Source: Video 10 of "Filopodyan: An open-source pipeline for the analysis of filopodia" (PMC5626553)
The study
The authors built Filopodyan, software in Fiji and R that outlines and tracks filopodia in time-lapse movies and measures fluorescence at their tips and bases. They apply it to the actin regulators ENA and VASP in growth cones of Xenopus laevis retinal ganglion cell axons, cultured from embryonic eye explants.

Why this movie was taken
It follows neighbouring filopodia on one growth cone expressing mNeonGreen-VASP (extra labelled VASP) and the membrane marker GAP-RFP, used to find the cell outline. Red is probably GAP-RFP; the display colour of VASP is not stated (probably green to cyan). Software overlay as described in the paper: magenta, edge of growth cone body; cyan, filopodium outline; orange to yellow, base; green, tip. Numbers are presumably track labels. Single z plane, HILO illumination, 100x objective, one frame per 2 s; the printed clock (min:s) runs from 00:00 to 03:58. Single panel; scale bar length not stated for the movie.

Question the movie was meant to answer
How does VASP fluorescence at a filopodium's tip relate to that tip's movement over time?

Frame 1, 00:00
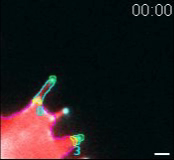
This is the advancing edge of a retinal ganglion cell axon's growth cone, which explores its surroundings with filopodia, thin membrane fingers each built around a bundle of parallel actin filaments. From other work, filaments add actin at the tip while the whole bundle flows rearward, so a tip advances when assembly outpaces that flow and retracts when it does not. VASP, a tetramer, binds growing barbed ends, holds off capping proteins and feeds in profilin-actin, so its amount at a tip might set the speed of extension. The movie tests whether the two rise and fall together, and whether neighbours obey the same rule.

At the start, the growth cone carries three protrusions: a long, slender filopodium, a shorter one beside it, and a stub at the point of a broad, tapering projection. VASP is strikingly concentrated at the tip of the shorter filopodium, which the software has not outlined, while its shaft shows mainly membrane marker; this suggests a cluster at the barbed ends. Smaller enrichments at that filopodium's base and along the neighbouring edge may be further sites of actin assembly. The tip overlays partly mask VASP on the other two. One frame cannot show which tips are growing; the extra VASP may itself favour protrusion.

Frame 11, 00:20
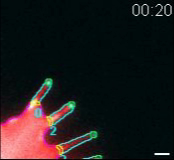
Neighbouring filopodia are now behaving differently, so tip movement seems to be set by each filopodium rather than by the growth cone as a whole. The middle filopodium (2) pushes its tip forward fairly steadily, keeping its dense VASP cluster throughout, as expected if VASP sustains assembly faster than rearward flow. Its gain in length is exaggerated by the software redrawing its base. Filopodium 0, with a weaker VASP signal, loses a little ground at its tip while the nearby growth cone edge also draws back.

The filopodium that began as a stub complicates this: its tip advances furthest, mostly in a burst between about 6 and 14 s, yet its VASP is only a faint smudge when the overlay drops out. The tip may have tilted out of the thin illuminated plane, or it may use other elongators such as ENA or formins. It also lengthens because the broad projection behind it recedes, exposing more shaft.

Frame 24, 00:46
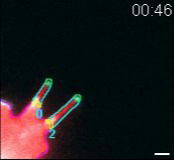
Each filopodium keeps its own balance of assembly and rearward flow. Filopodium 2 barely moves until about 24 s, then extends steadily with VASP still at its tip. Filopodium 0 stalls: its tip holds position although it too carries VASP, so assembly there probably just matches the flow, and VASP presence alone does not dictate advance. Length misleads in both, because the base boundaries shift back and forth with the growth cone edge.

The third filopodium sweeps away from its neighbours while its tip moves outward, then leaves the field. Its tip VASP is distinct near 38 s, so the earlier faint signal was not a lasting absence; changing focus may explain it.

VASP also marks the edge between filopodia. A patch appears in the bay beyond filopodium 2 at about 24 s, and the membrane there pushes out over the next 8 s, probably on branched actin. By 46 s a new lobe behind filopodium 0 carries a bright VASP rim.

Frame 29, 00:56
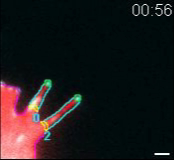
The growth cone is redistributing its protrusion: one flank advances while the other withdraws, and both tracked filopodia stand still between them. The lobe behind filopodium 0 pushes out steadily by more than the scale bar's length in 10 s. VASP stays at its leading rim and, by the end, is clearest at the corner facing filopodium 0 and farther back along the front. This fits VASP-assisted assembly on a branched network, and such foci might seed new filopodia. Beyond filopodium 2 the edge retreats just as steadily, probably because rearward flow and contraction outpace assembly there. The stationary tips argue against whole-cell drift.

Filopodium 2 has stopped advancing with VASP still dense at its tip, so even within one filopodium VASP's presence does not guarantee extension. Both shafts lengthen mainly because their bases shift rearward. A strong VASP patch persists near filopodium 0's base, perhaps marking local actin assembly.

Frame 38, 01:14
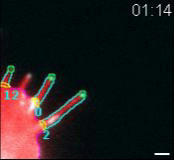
The growth cone is converting a broad lobe into new filopodia, and this supports the earlier guess that VASP foci seed them. The VASP focus at the lobe's corner facing filopodium 0 is already dense at 01:00, before a shaft is distinct, then stays at the tip of an untracked filopodium as it grows steadily outward. Probably VASP gathers neighbouring barbed ends and keeps them elongating as a bundle. Filopodium 12 arises from the lobe's front at 01:04, yet shows little VASP at its tip under the overlay. Both shafts also lengthen because the lobe front draws back after 01:02.

After 01:04 membrane fills the bay beside filopodium 0 and surrounds its VASP-rich base, which hardly moves; this probably reflects branched-actin protrusion. The flank beyond filopodium 2 reverses its retreat, with VASP along the returning edge.

Filopodia 0 and 2 resume slow advance with VASP at their tips. A patch also brightens in filopodium 2's proximal shaft, so VASP is not confined to tips.

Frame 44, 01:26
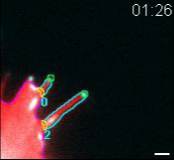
Branched-network protrusion is now swallowing filopodia from their bases. Membrane spreads outward between filopodium 0 and its untracked neighbour, with a VASP patch along the advancing edge, most clearly from 01:20. Filopodium 0 shortens by about 40% while its tip barely moves, so this is not tip retraction. Its tip VASP holds until about 01:24 and is clearly weaker by 01:26. The untracked filopodium has stopped growing and slips back slightly, yet keeps its dense tip VASP, so the two neighbours now differ in VASP although neither advances.

As the membrane advances, the elongated VASP patch at filopodium 0's old base stays nearly still and is left behind the edge. That weakens the earlier reading of assembly at the base; an adhesion, where VASP is known to gather in other cells (PMC6639384), seems likelier. The nearly stationary patch in filopodium 2's shaft might be similar.

On the far side, the edge withdraws and filopodium 12 fades, perhaps tilting out of the illuminated plane. Beyond filopodium 2, the bay fills as VASP foci appear progressively closer to its base; filopodium 2's tip gains only slightly.

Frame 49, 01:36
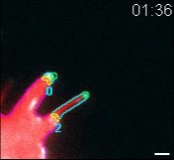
Two filopodia are being merged into one broad finger, and only one of them still carries VASP. Filopodium 0's own tip has lost nearly all its VASP by 01:28 and wavers without clear net extension until about 01:34. Membrane fills the gap between it and its untracked neighbour, whose VASP-rich tip sweeps sideways by more than one scale bar in 10 s to meet it. VASP forms a band along the blunt front by 01:30, then concentrates at the combined tip by 01:36. Meanwhile the finger's far edge draws in, narrowing it. Probably the two actin bundles are converging as branched actin fills the web between them; in fibroblasts, laterally drifting bundles join at their tips and then merge like a zipper (PMC7296148). The VASP now reported at tip 0 therefore comes largely from its neighbour, so the tip labelled 0 is not the same tip before and after.

Filopodium 2 also shortens because its base advances; its VASP-bearing tip barely moves. Its shaft patch stays nearly still and dims as the growth cone body engulfs it. Like the persistent patch behind filopodium 0, this fits an adhesion, perhaps disassembling.

Farther along that flank, the edge dips back, then returns with fresh VASP from about 01:32.

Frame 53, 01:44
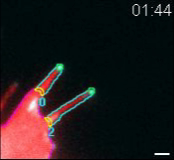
The merged finger is resolving into a single growing filopodium. Its blunt VASP band becomes one compact tip cluster by 01:38, and no second tip reappears, which supports the merger of filopodium 0 with its neighbour. The tip then advances fairly steadily to 01:44, VASP still concentrated there, as expected if the gathered barbed ends elongate together. The finger tapers, probably as its bundles draw together and the branched web between them is cleared rearward. Most of the gain in length comes from its base receding.

Filopodium 2 also advances modestly and steadily, without an obvious VASP rise under the overlay. Its base recedes too, re-exposing a VASP-rich stretch of shaft that barely moves. The patch behind filopodium 0 likewise stays put and broadens, which favours persistent adhesions over disassembly.

The far edge retreats while the flank beyond filopodium 2 pushes outward. There, the edge VASP dims as protrusion continues, so local VASP and membrane advance need not peak together.

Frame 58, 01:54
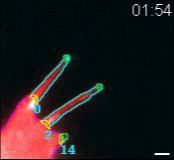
Both filopodia keep extending from a growth cone that is partly withdrawing beneath them, so assembly still outpaces rearward flow at their tips. Filopodium 0 advances throughout, with VASP compact at its tip, but nearly half its added length comes from its base receding. Its base now meets the strong VASP patch, which has hardly moved, again favouring an adhesion. Filopodium 2 gains mostly at its tip while its tip VASP looks weaker, especially from about 01:50. Advance therefore does not require a concurrent VASP rise here; other elongators may sustain it, although the overlay or a slight tilt out of focus could hide signal.

The flank beyond filopodium 2 swells into a rounded lobe, probably pushed by branched actin, then produces the newly tracked stub 14 by 01:54. No dense VASP focus is obvious before it appears, unlike the earlier untracked filopodium, so seeding by visible VASP foci may not be general.

On the opposite side, a faint, untracked filopodium disappears by 01:48, having retracted or left the illuminated plane or field.

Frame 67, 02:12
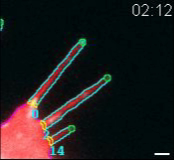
Three neighbouring filopodia now extend together, with tip assembly outpacing rearward flow in each, but at different rates. Filopodium 0, whose tip keeps a compact VASP cluster, advances nearly twice as far as filopodium 2 or 14, whose tips show little VASP under the overlay. Between neighbours, more VASP goes with faster growth, but the match is poor within each one. Filopodium 2's tip VASP sinks to roughly a quarter of its level at 01:44, yet its speed falls only by about a third to 40%. Filopodium 0 moves fastest at about 02:00–02:04, just as its VASP starts to dip. Other elongators, or barbed ends already protected, probably sustain the dim tips. Growth of 0 and 2 is now mostly true tip advance, since their bases recede little.

Filopodium 14 also gains length as its parent lobe withdraws, probably because branched actin no longer outpaces rearward flow there. Its tip swings toward filopodium 2 by 02:12.

The VASP patch in filopodium 2's shaft brightens in place until about 02:04–02:08, then dims, while the tip advances steadily. An adhesion turning over remains plausible, although filopodium 0's basal patch also looks dimmer at 02:12, so a focus change could contribute. A VASP-bearing tip enters from outside the field by 02:12.

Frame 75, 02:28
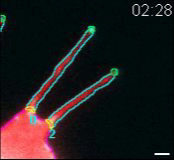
The growth cone loses filopodium 14 while filopodia 0 and 2 keep extending. Filopodium 14 swings toward filopodium 2 without lengthening, then disappears as a separate shaft between 02:20 and 02:22. Filopodium 2's base jumps outward at the same moment. Lateral merging of their proximal shafts is plausible, but fast retraction or leaving the illuminated plane is possible; no second shaft confirms fusion.

Filopodium 0 advances steadily by about one scale bar, with its VASP cluster more prominent from 02:16 but no gain in speed; filopodium 2 gains roughly half as much. Tip 2 regains VASP from about 02:16, most clearly at 02:22, while its speed hardly changes, so movement does not respond at once. The single dim reading at 02:28 may come from the marker lying off the true tip or from focus. A slight swelling slides baseward along filopodium 0 by about one scale bar from 02:16 as its tip advances, perhaps carried by rearward actin flow.

Filopodium 0's basal VASP patch dims while filopodium 2's stays bright until 02:20. This argues against the focus change suggested earlier and favours independent adhesion turnover. Fresh VASP appears on the edge between them by 02:26.

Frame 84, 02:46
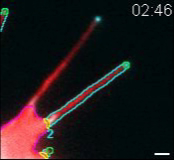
Filopodium 2 has caught up in speed with filopodium 0. Its tip advances by nearly one scale bar, slightly more than filopodium 0's, whereas it gained only about half as much before. Its VASP, regained in the previous interval, stays at a roughly steady level, while its speed rises from 02:28 and is greatest at about 02:32–02:36. VASP therefore returned roughly 10 s before the acceleration, as expected if it primes assembly, though one event cannot show cause. Filopodium 0 slows progressively despite a compact VASP cluster, plainly visible once its outline drops out, so assembly there probably now exceeds rearward flow by less. Both tips barely move between 02:44 and 02:46.

Filopodium 0's swelling slides farther baseward by a little more than a scale bar while its tip advances, again consistent with rearward flow.

Beneath them the growth cone withdraws, most strongly beyond filopodium 2 after 02:34. The new stub there seems left standing as neighbouring membrane recedes, where VASP marked the edge at 02:36; an actin bundle or adhesion may hold it. VASP on the edge between the filopodia fades without sustained protrusion. On the opposite flank VASP flares at 02:40–02:42 and is gone by 02:44 without obvious protrusion, while filopodium 2's proximal patch persists.

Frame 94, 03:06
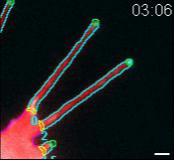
Filopodium 0 switches from extension to retraction while filopodium 2 holds its gain, so the balance of assembly and rearward flow now differs between neighbours. Tip 0 creeps forward until about 02:52, stalls, then draws back along its own axis after 03:00 by a little under half a scale bar. Its VASP cluster is bright throughout the stall, strongest at about 02:54, and is still compact as the tip first moves back; it dims only by about 03:06. Here the stop clearly comes before the VASP loss, so something else must have slowed assembly or sped up rearward flow, perhaps capping or a limited supply of actin monomer. Tip 2, edging forward, looks brighter.

The shaft patches near the bases stay in place but change oppositely: filopodium 0's strengthens from about 02:56 as filopodium 2's fades, favouring independent adhesion turnover.

VASP briefly marks the edge beside stub 15 at 02:50–02:52, before its tip advances, mainly after 02:56, so local assembly may have restarted it. Next to it, the bay deepens until about 03:02, then partly refills. The distant filopodium extends steadily.

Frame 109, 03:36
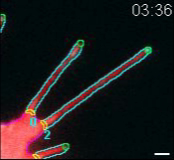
Filopodium 0 is now collapsing while filopodium 2 surges past it. With its base almost fixed, tip 0 withdraws by about 1.75 scale bars along its own axis at a nearly constant speed. Its tip VASP weakens until 03:12 and is almost absent from 03:14, when a VASP-bearing patch appears in the shaft just behind. A swelling with diffuse VASP then follows the tip back, perhaps membrane bunching or VASP that has left the barbed ends. Retraction began with VASP present and does not speed up when it goes, so VASP loss accompanies retraction rather than triggering it. The tip falls back almost as fast as the earlier swelling slid toward the base, as expected if assembly has nearly stopped and rearward flow carries the bundle in.

Tip 2, already VASP-rich, creeps at first, gathers speed from about 03:08 and is fastest at about 03:20–03:32 with its cluster intact. VASP accumulation again preceded acceleration here, as expected if it primes assembly.

Filopodium 15 also extends, mainly after 03:16, with little visible tip VASP; its receding base exposes more shaft. The distant filopodium withdraws alongside filopodium 0, so protrusion now favours one flank, possibly an early reorientation of the growth cone.

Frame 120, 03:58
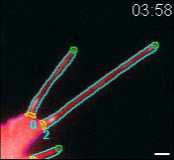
Protrusion is winding down across this part of the growth cone, and by the end rearward flow matches or exceeds assembly at every tip still in view. Filopodium 2 advances by about half a scale bar until 03:48, then stalls. Its tip VASP dims in two steps: it is already lower at 03:36–03:38 than seconds before, as the advance slows, holds there with fluctuations until about 03:48, then fades to roughly half by 03:58 after the stop. VASP loss therefore begins before this stall but is completed after it. Filopodium 0 keeps retracting until about 03:50, then holds its position. VASP reappears at its tip at 03:42–03:46, while it is still slowing, then eases; this may restore enough assembly to balance the flow, although the marker may also have settled back onto the true tip.

Filopodium 15 now retracts steadily with little visible tip VASP, and the distant filopodium leaves the field by 03:48; the earlier guess of reorientation toward one flank therefore weakens.

VASP patches near both filopodial bases brighten in place while the tips slow, consistent with stable adhesions but not proof of fully independent turnover. Overall, VASP and tip movement are coupled within individual filopodia, but loosely, and which changes first differs between neighbours.

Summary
Each filopodium of this retinal ganglion cell growth cone lengthens or shortens according to its own balance. From other work, actin assembly at the tip, which VASP promotes, competes with rearward flow of the bundle. Early on (00:00–01:14), filopodium 2 extends in steps with dense tip VASP while filopodium 0 barely moves. From 01:00 a VASP focus on a lobe's edge becomes the tip of a new filopodium. By 01:36–01:44 that filopodium apparently merges with filopodium 0, whose own tip had lost its VASP by 01:28, leaving one compact cluster. The merged filopodium 0 then extends strongly until about 02:52, stalls, and retracts from 03:00 to about 03:50; its VASP is almost absent from 03:14. Filopodium 2 keeps advancing at 02:00–02:14 with little tip VASP, accelerates after 02:28 and again after about 03:08, then stalls after 03:48. Meanwhile the growth cone edge advances and withdraws locally, probably through branched actin, so much early length change comes from moving bases. VASP patches near both bases stay almost stationary.

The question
The movie answers the question partly: the neighbours do not obey one rule. Over the whole movie, filopodium 0 extends when VASP-rich and withdraws when VASP-poor, but movement changes first. It stalls at 02:52 with VASP at its strongest and starts back at 03:00, about 14 s before its tip is empty. This match rests mainly on that one switch and on the merger, which brought in a neighbour's VASP.

Filopodium 2 shows no overall match, since it advances with least VASP at 02:00–02:14. Yet its VASP rises at 02:16–02:22 and at about 02:56–03:04 come roughly 10 s before its accelerations, and it starts dimming before its last stall. There VASP may prime assembly.

Filopodia 14 and 15 extend with little visible VASP, so other factors must contribute; in these neurons, TOCA-1 and its coincidence with Ena also correlate with protrusion (PMC11006392). The overlay, focus and some bleaching obscure intensities, and correlation cannot establish cause; quantified traces from more filopodia are needed.

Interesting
1. VASP patches near the bases of filopodia 0 and 2 recur at nearly the same places from start to end, while edges pass back and forth over them and their brightness varies. They may be adhesions anchoring the bundles; in other cells VASP exchanges quickly at fixed focal adhesions (PMC6639384). Their positions are clear, their identity only plausible. Co-imaging paxillin or vinculin, and varying laminin, would test this.

2. Filopodium 0 apparently fuses with a VASP-rich neighbour (01:26–01:44), then extends for about a minute. The VASP seems to come mainly from the neighbour, while barbed ends may be pooled; in fibroblasts, a fused bundle is thought able to grow slightly longer (PMC7296148). I am fairly confident of merger, but not that it caused the growth. Imaging actin bundles with super-resolution and comparing merged with unmerged filopodia would test this.

3. A swelling slides baseward along filopodium 0 as its tip advances (02:16–02:46), at about one scale bar per 14 s. The same tip later retracts at a similar speed, about one scale bar per 17 s, once its VASP has gone. Both may report rearward actin flow, or the swelling may be a membrane wave; confidence is low. Actin speckle imaging would show whether speeds match, and inhibiting myosin II should slow both if flow carries them.

